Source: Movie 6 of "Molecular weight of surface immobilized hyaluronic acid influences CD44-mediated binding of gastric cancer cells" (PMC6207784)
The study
The authors coat tissue culture polystyrene with a layer of poly-L-lysine and then a crosslinked layer of hyaluronic acid (HA) of 6.4, 752 or 1500 kDa. They test how two human gastric cancer cell lines, AGS and MKN45, which carry the HA receptor CD44, behave on these surfaces.

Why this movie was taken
It is one of ten live recordings for the single-cell motility assay (two cell lines, each on three HA coatings, poly-L-lysine alone and bare polystyrene). This one shows MKN45 cells on the 6.4 kDa HA coating. It is a single greyscale field that looks like transmitted light, with no fluorescent marker described for it; the black side bars are not part of the image. Methods: inverted microscope, 40X, 37 °C, 5% CO2, one image per minute for 60 min. The file has about 122 distinct frames, so the exact time per frame is unsure. No clock or scale bar is visible, and the time since seeding is not stated.

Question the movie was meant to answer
Do individual MKN45 cells move on this surface, and if so how far, over the recording?

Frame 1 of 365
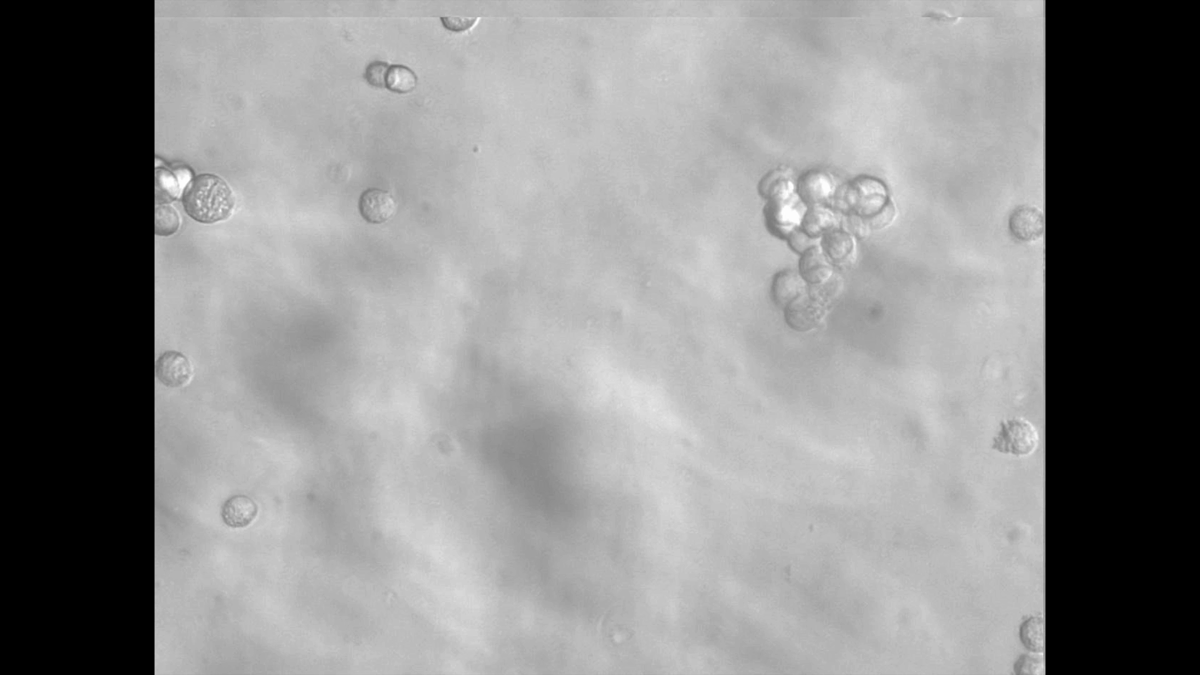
MKN45 cells, a human gastric cancer line, have settled on short hyaluronic acid crosslinked over poly-L-lysine, and the test is whether this layer gives single cells enough grip to crawl. A crawling cell pushes its front out with actin, anchors it, and pulls the rear along with myosin. Here the anchor could be CD44, which binds HA and connects to cortical actin through ERM proteins and ankyrin, or integrins gripping adsorbed serum proteins. HA is hydrated and negatively charged, so it usually limits protein adsorption and integrin spreading. A 6.4 kDa chain has only about 16 disaccharides, so each chain can probably engage few CD44 molecules at once.

The cells now look weakly attached or unspread: isolated ones are nearly round with granular cytoplasm, and none shows a broad flat lamella or a front and rear. MKN45 is known to grow rounded and loosely attached, so shape alone does not implicate the coating. Over a dozen cells are piled into a clump several layers deep, which suggests that they hold each other at least as well as the surface, whether they aggregated here or were seeded together. One single cell near the edge of the field has a ragged, one-sided fringe, possibly blebs or ruffles, though damage or attached debris could look similar. Only later frames can show movement.

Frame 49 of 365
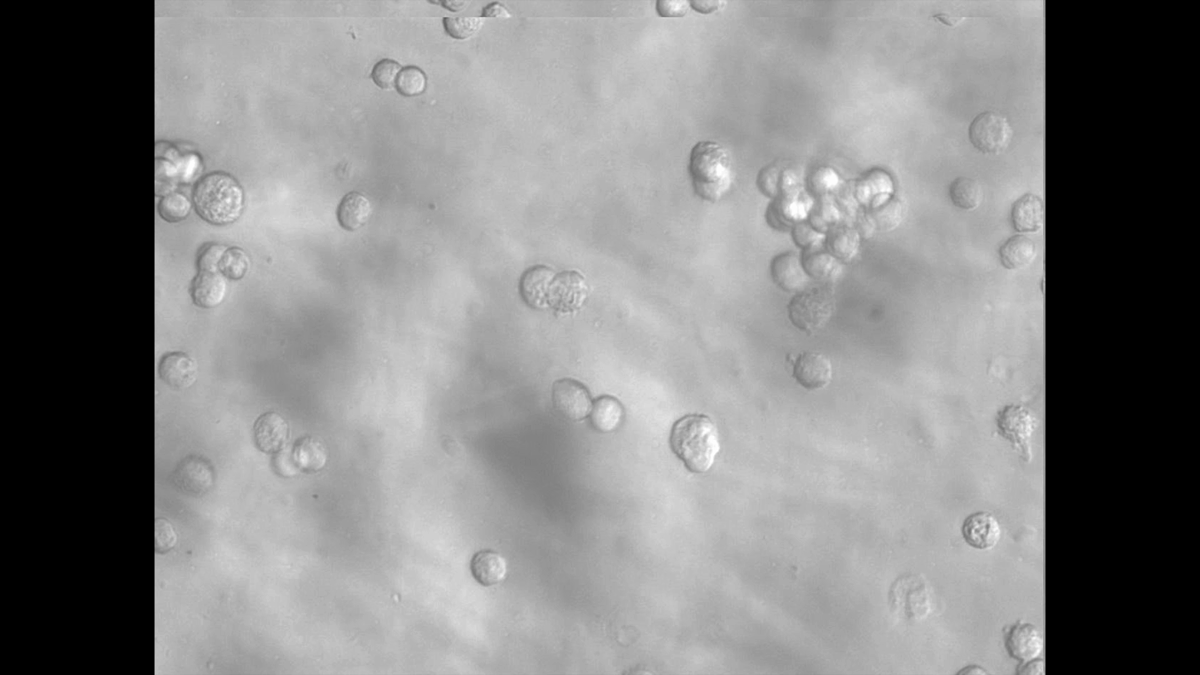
Cells are still arriving from the medium, so the population had not finished settling as the first note implied. Singles, pairs and triplets appear in previously empty areas, mostly by frame 25, while the large clump stays put, which rules out a change of field. One early single vanishes by frame 17, and what looks like one round cell crosses about five cell diameters between frames 33 and 49, passing out of focus. With no visible front or rear, it is probably drifting or rolling unattached. Neither arrivals nor this drift should count as motility.

Resident singles mostly hold position. One shifts under a diameter early, then stops, suggesting a slip before weak contacts hold.

Cell surfaces are active, though: the ragged cell remodels its fringe into a tail, and newly landed pairs swivel and press closer. Actomyosin-driven blebbing and cell–cell adhesion, possibly E-cadherin, could explain this, but currents may turn the pairs too. No cell has spread or clearly crawled.

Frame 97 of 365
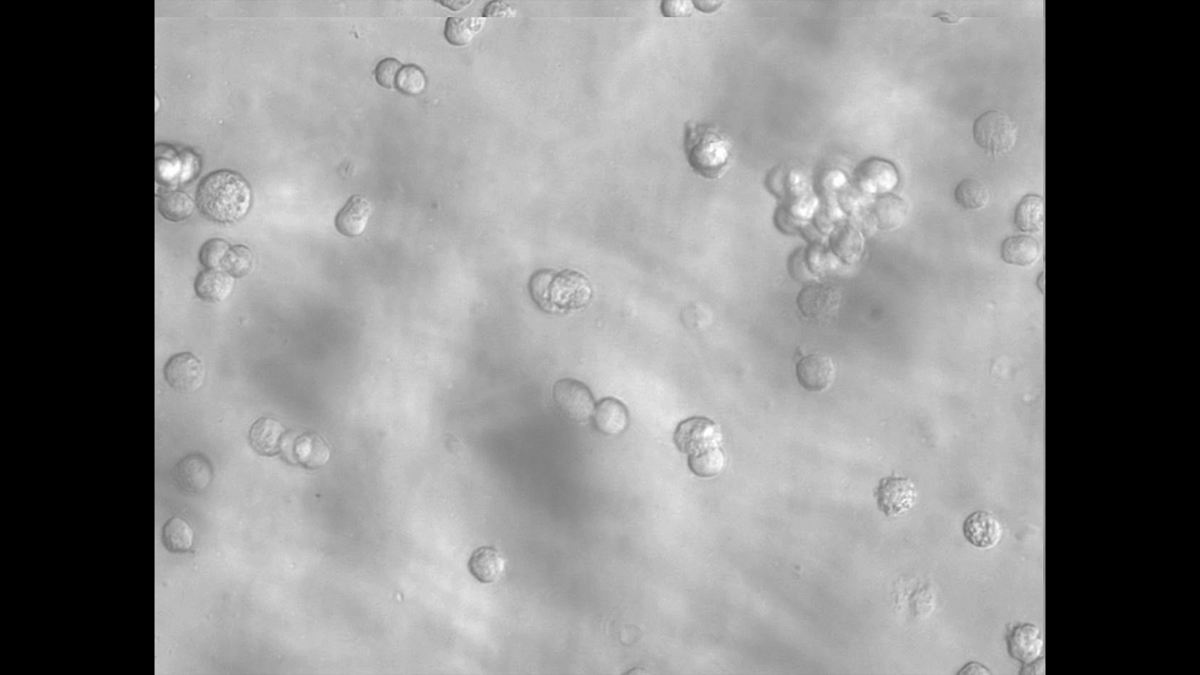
The ragged MKN45 cell has come loose from its spot and travelled about three cell diameters, the first sustained displacement by a resident single. It keeps its tail until about frame 57, rounds up by frame 65, then moves in one general direction, covering about half of the distance after frame 89. Losing the tail first suggests that it was a tether or last adhesion, which myosin pulled in or which simply gave way. The cell stays round, with a rough, probably blebbing surface and no lasting front. It reaches about one diameter per image and broadly follows the heading of the round cell that drifted earlier, so rolling or drifting is likelier than crawling, though weakly adherent amoeboid movement remains possible.

A large rough body that had looked like one outline lengthens, and by frame 73 a smaller smooth cell bulges from it behind a clear waist. A partner rolling out from underneath, or a division furrow, could give this doublet.

Other singles and pairs stay near their places. Cells at the clump's lower edge draw up toward their neighbours and a gap opens between them and the rough-surfaced cell, which stays put, so here a cell–cell contact gave way before grip on the HA did.

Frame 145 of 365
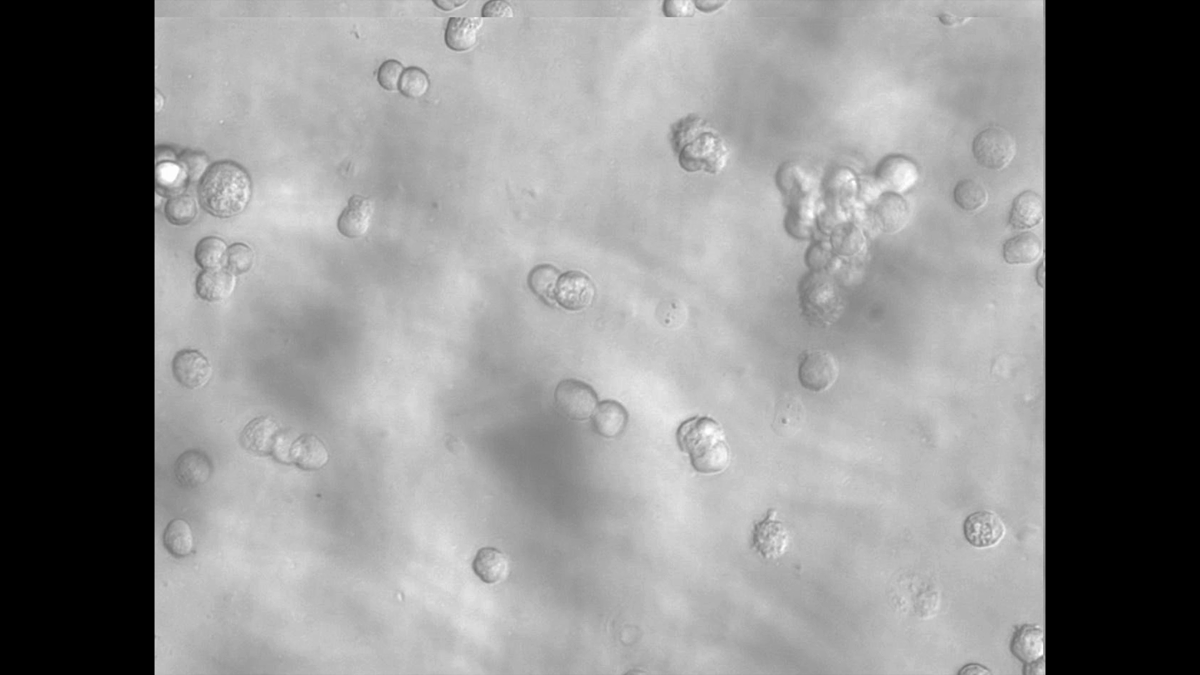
The ragged MKN45 cell travels another three to four diameters in the same general direction, moving in bursts: fast at first, nearly stalled around frame 115, slow again by frame 137, then another jump. It stays round and rough, with a small knob at frame 145 but no lasting front. Transient weak contacts that catch and release a rolling cell could explain this rhythm. Displacement alone would score this cell as motile.

Two pale discs with a few granules, probably lysed ghosts or shed vesicles rather than spread cells, drift in and park by about frames 109 and 121. Both drift broadly the way the ragged cell is going, and the second moves over a diameter while that cell is stalled. Unattached objects are therefore being carried in this direction, which favours passive transport of the ragged cell between catches. Its resident neighbours are not swept along, but they may be better attached, so amoeboid movement is still possible.

The clump rearranges rather than disperses. By frame 121 cells at its lower edge have closed the gap to the rough-surfaced cell, and they then slide onto it and stay there. Cell–cell adhesion with cortical tension could draw them together, or upper cells may simply settle. Most other singles stay close to their places, though one develops a bleb-like lobe; none spreads.

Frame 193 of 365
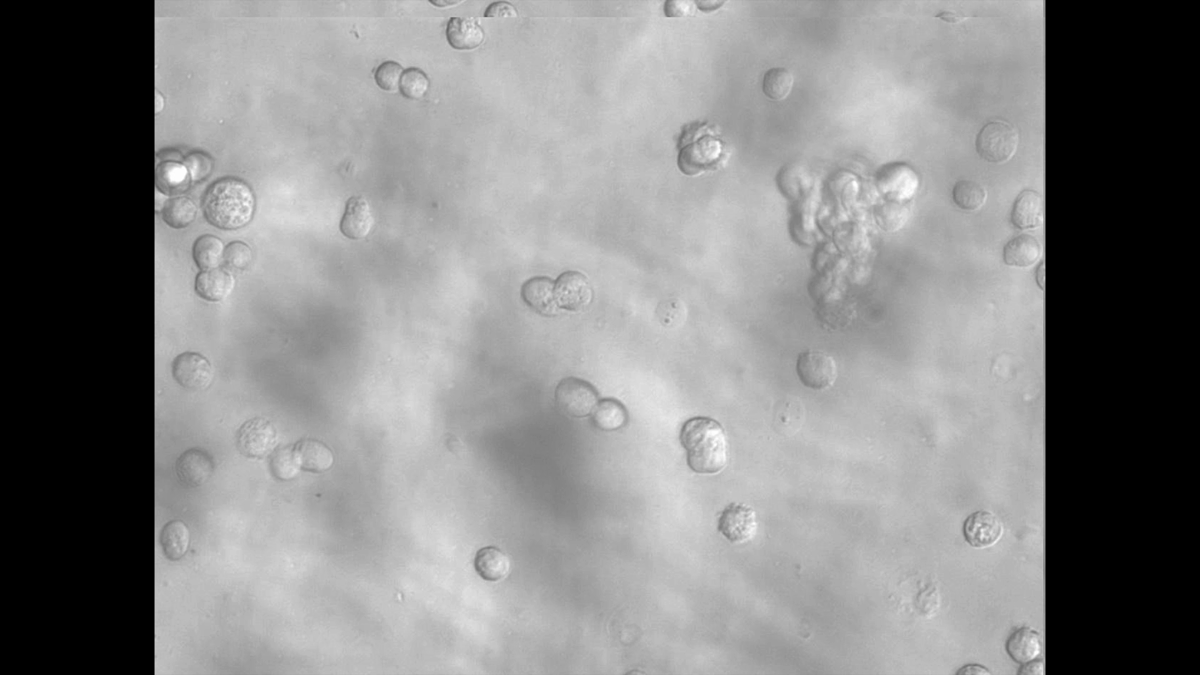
The ragged MKN45 cell slows sharply, covering about one diameter, and changes course. It travels on in its old direction until about frame 161, slips back by about a quarter of a diameter by frame 169, stalls to about frame 177, then turns roughly at right angles, toward the compact doublet. It loses its knob by frame 161 and stays round and rough without a lasting front. The slip and turn weaken the idea of a steady current as the only cause. Bleb-driven amoeboid movement over weak contacts becomes more plausible, though recoil and pivoting on an unseen tether or a shifting flow could also explain them.

Cell–cell contacts do most of the other remodelling. The doublet that had opened into two lobes closes again into one smooth capsule by frame 169. Cortical tension and adhesion broadening the contact would do this, and so would an incomplete division furrow regressing. The triplet chain bends, and its granular end cell acquires a fine rough fringe by about frame 181. Another pair pivots without separating. At the clump's lower tip, cells spill farther over the rough-surfaced cell, which shifts outward and blurs, so settling may contribute as much as adhesion.

Another single has arrived near the clump by frame 169, then stays put. Most resident singles also hold their places, and none spreads.

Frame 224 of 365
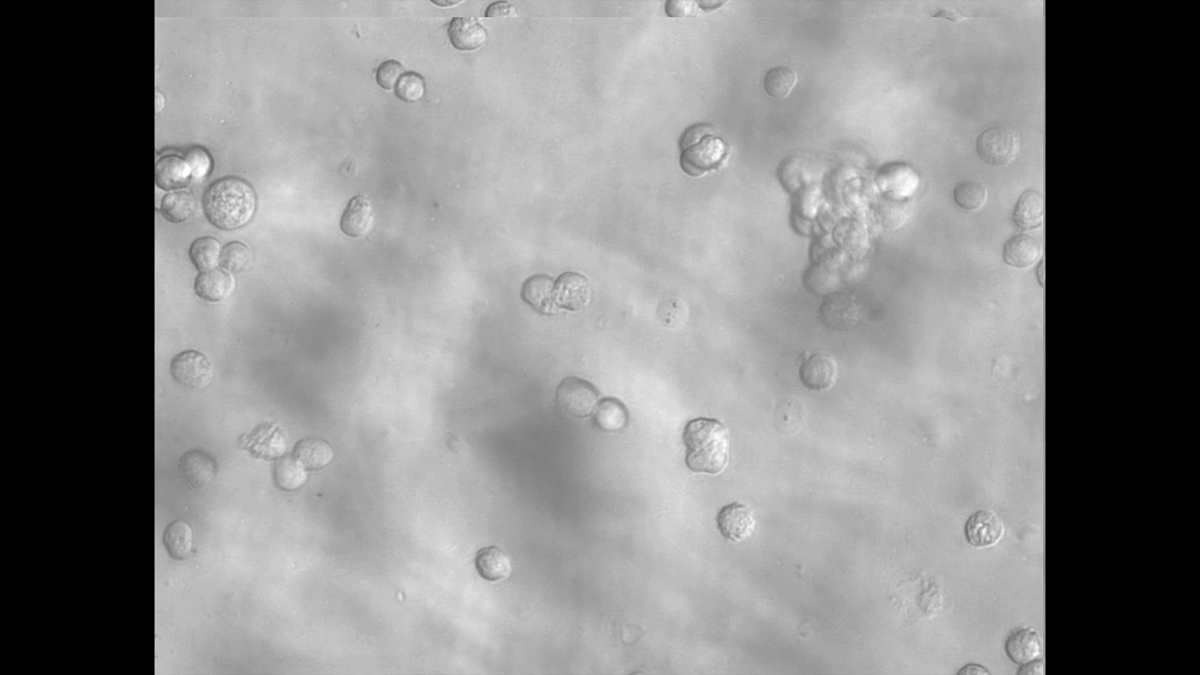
The ragged MKN45 cell has stopped: it stays round and rough but holds within a small fraction of a diameter throughout. An active-looking surface is therefore not enough for travel here, and its earlier motion was episodic, as expected if weak contacts hold and release it, whether it crawls or rolls.

Surface activity changes in other cells without carrying them anywhere. The granular end cell of the triplet chain, already finely fringed at frame 193, becomes coarsely folded and ragged from about frame 199 and grows rougher to frame 224. Vigorous blebbing or ruffling could do this, but so could early membrane damage. In the doublet beside the clump, the rough crown smooths by about frame 205 while a ragged skirt persists on the opposite side, so only part of that surface has quietened; cortex reassembly retracting blebs could explain this.

The triplet bends further as its middle cell shifts, and another pair pivots without separating. At the clump's lower tip, cells draw back toward the clump and round up, leaving the rough-surfaced cell less covered. This partial reversal weakens passive settling as the explanation and fits shifting cortical tension and cell–cell adhesion better. No single spreads or clearly crawls.

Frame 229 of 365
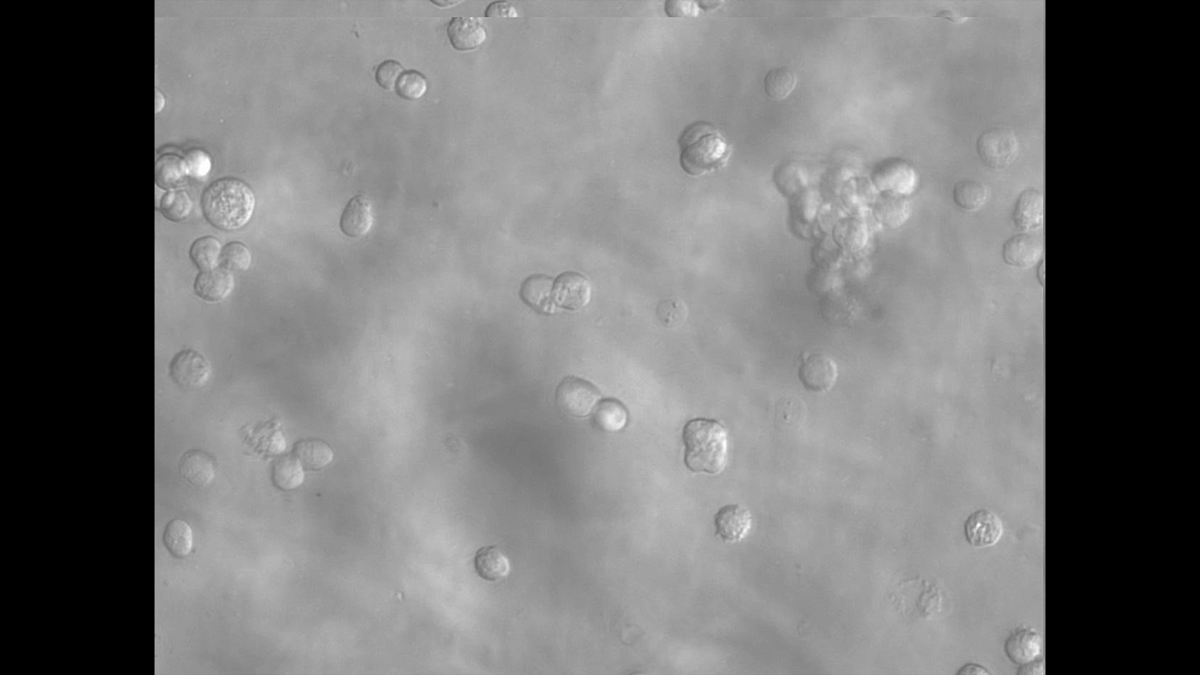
The granular end cell of the triplet keeps losing its compact form: its far side breaks up into loose folds and fragments, leaving a smaller smooth body beside its neighbours. Vigorous actomyosin-driven blebbing could do this, but the worsening raggedness also fits a failing membrane and early cell death. Its contrast has not dropped once the dimmer light of this frame is allowed for, so it has probably not yet lost its contents. It still lies against its partners, and the two smooth cells keep their shapes and contact, so the change is confined to one cell.

The ragged single MKN45 cell remains essentially in place, with at most a tiny new edge protrusion, so its pause continues. The compact doublet's outline is slightly more lobed without the pair travelling, which fits local cortical contraction. The clump and its lower tip look blurrier, but the lighting changes abruptly at this frame, dimming the field by about an eighth, while isolated pairs stay as sharp as before. This is not clear evidence of rearrangement. No single spreads or crawls.

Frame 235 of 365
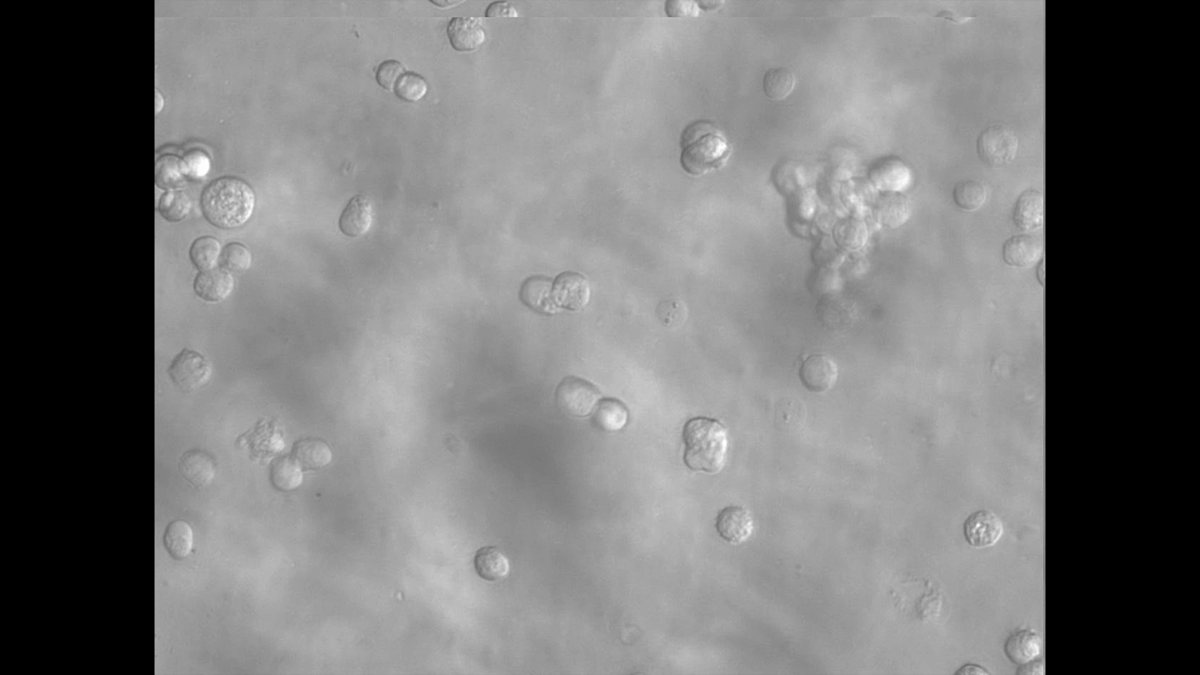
The granular end cell of the triplet is still remodelling, with loose folds now reaching farther from its partners and the smaller smooth body no longer distinct. Moving folds suggest that some cortical activity may persist, but blebbing also occurs in dying cells, and the edge has not resealed into a compact outline, so damage remains possible. Its two smooth neighbours keep their contact.

A resident single near the triplet changes from round to angular, with small points on its far side. Local actin protrusion or cortical contraction could shape these, but the cell does not travel, and one new shape is too little to call polarity.

The ragged MKN45 cell shifts only slightly and loses its tiny edge protrusion, so its pause essentially continues. In the clump, the bright upper cell edges inward, consistent with cell–cell tension, though stacked cells can also settle. No single spreads or clearly crawls.

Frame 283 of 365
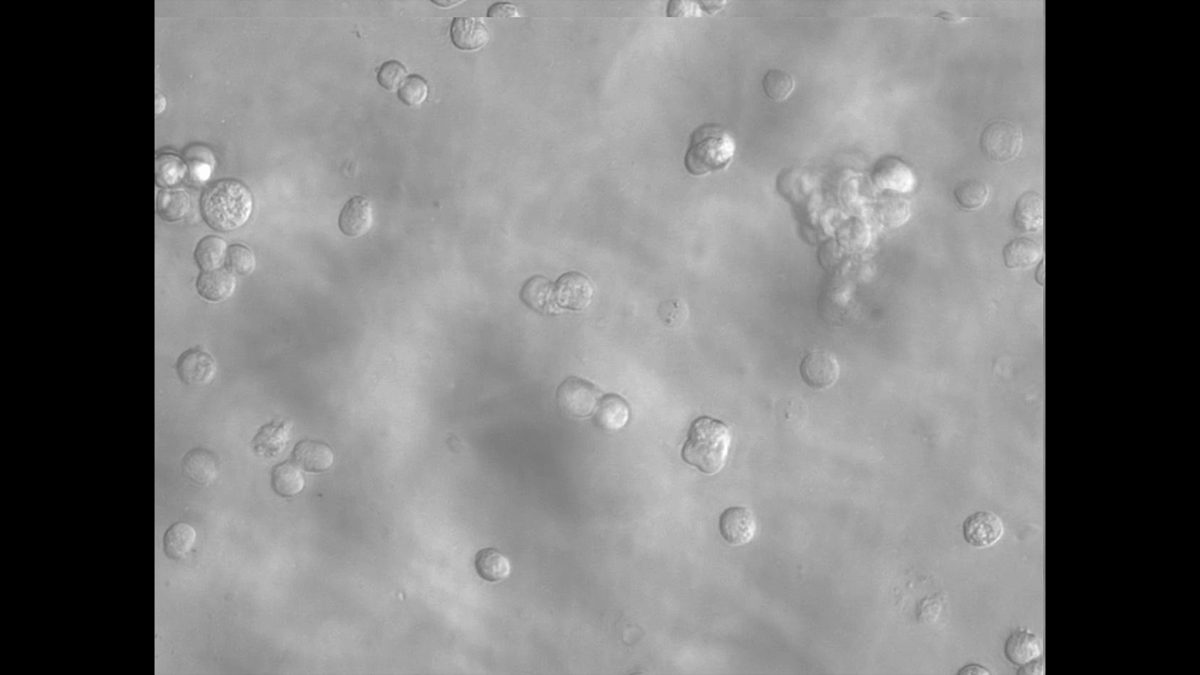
The MKN45 cells keep reshaping their surfaces and contacts, but none turns this activity into travel. The ragged single stays parked near the compact doublet and becomes smoother, so its pause now coincides with a quieter surface. That fits a calmer cortex with fewer blebs or ruffles, though it does not show that the earlier surface activity drove its movement.

The triplet's granular end cell draws its loose folds into a smaller, angular body, still rough and with less obvious contact with its partners. Cortical contraction could do this, but so could shrinkage of a dying cell; it has not regained a smooth outline. The angular single nearby rounds up again and shifts only a fraction of a diameter, so its points were transient rather than polarity.

At the clump's lower tip, cells again slide onto the rough-surfaced cell. This undoes the earlier retreat and suggests loose, shifting adhesions, with settling possibly contributing. The compact doublet grows more lobed, and the doublet beside the clump pivots without separating.

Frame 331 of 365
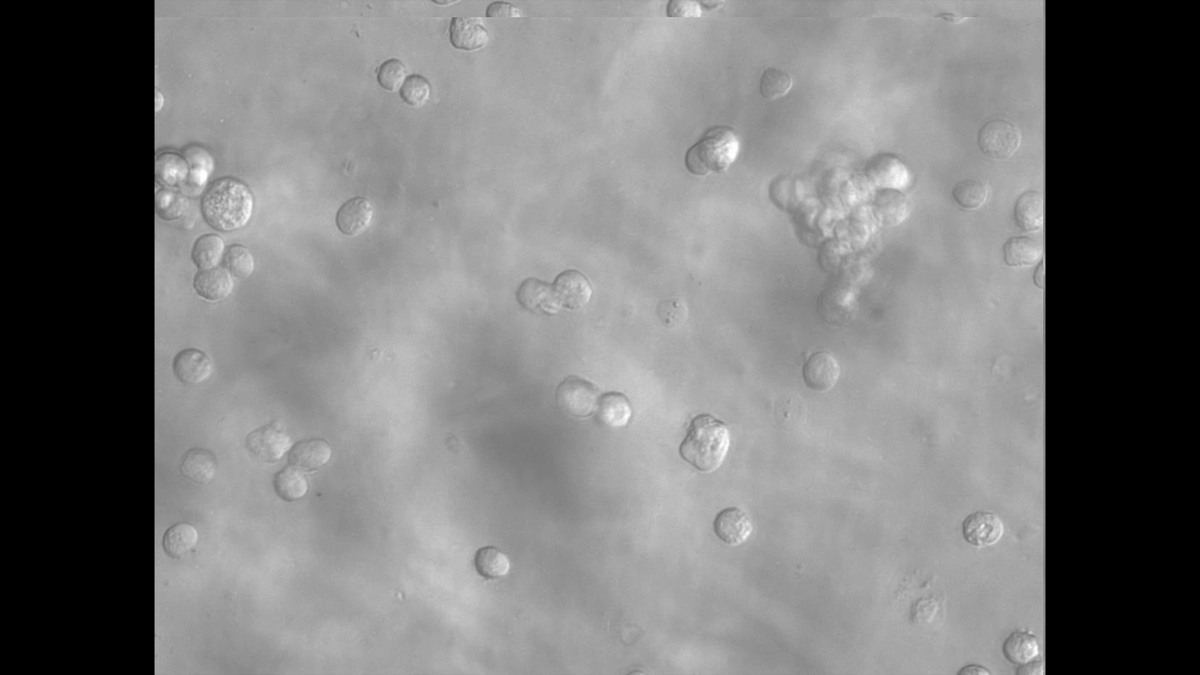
The triplet's granular end cell swells, and this looks more like a failing cell than a recovering one. It stays small and angular through about frame 299, then broadens, and by frame 331 it is a paler, lumpy body lying close against its partner, with its granular texture slightly softened while the partner's stays crisp. Water entering through a leaky membrane would enlarge a cell and dilute its cytoplasm in this way. Rebuilding the actin cortex under retracting blebs could also fill out the outline, but the edge has not become smooth or round, so recovery is not shown.

Elsewhere, MKN45 cells change shape without travelling. An isolated cell near the clump, already flat on one side at frame 283, becomes more angular by about frame 301 but shifts only slightly, so local cortical tension or protrusion is not producing a crawl. The doublet beside the clump pivots, exposing more of its smooth partner, and cells along the clump's side bulge outward while remaining attached, which fits loose but durable cell–cell contacts. The formerly ragged single stays near the compact doublet, prolonging its pause, and no single spreads.

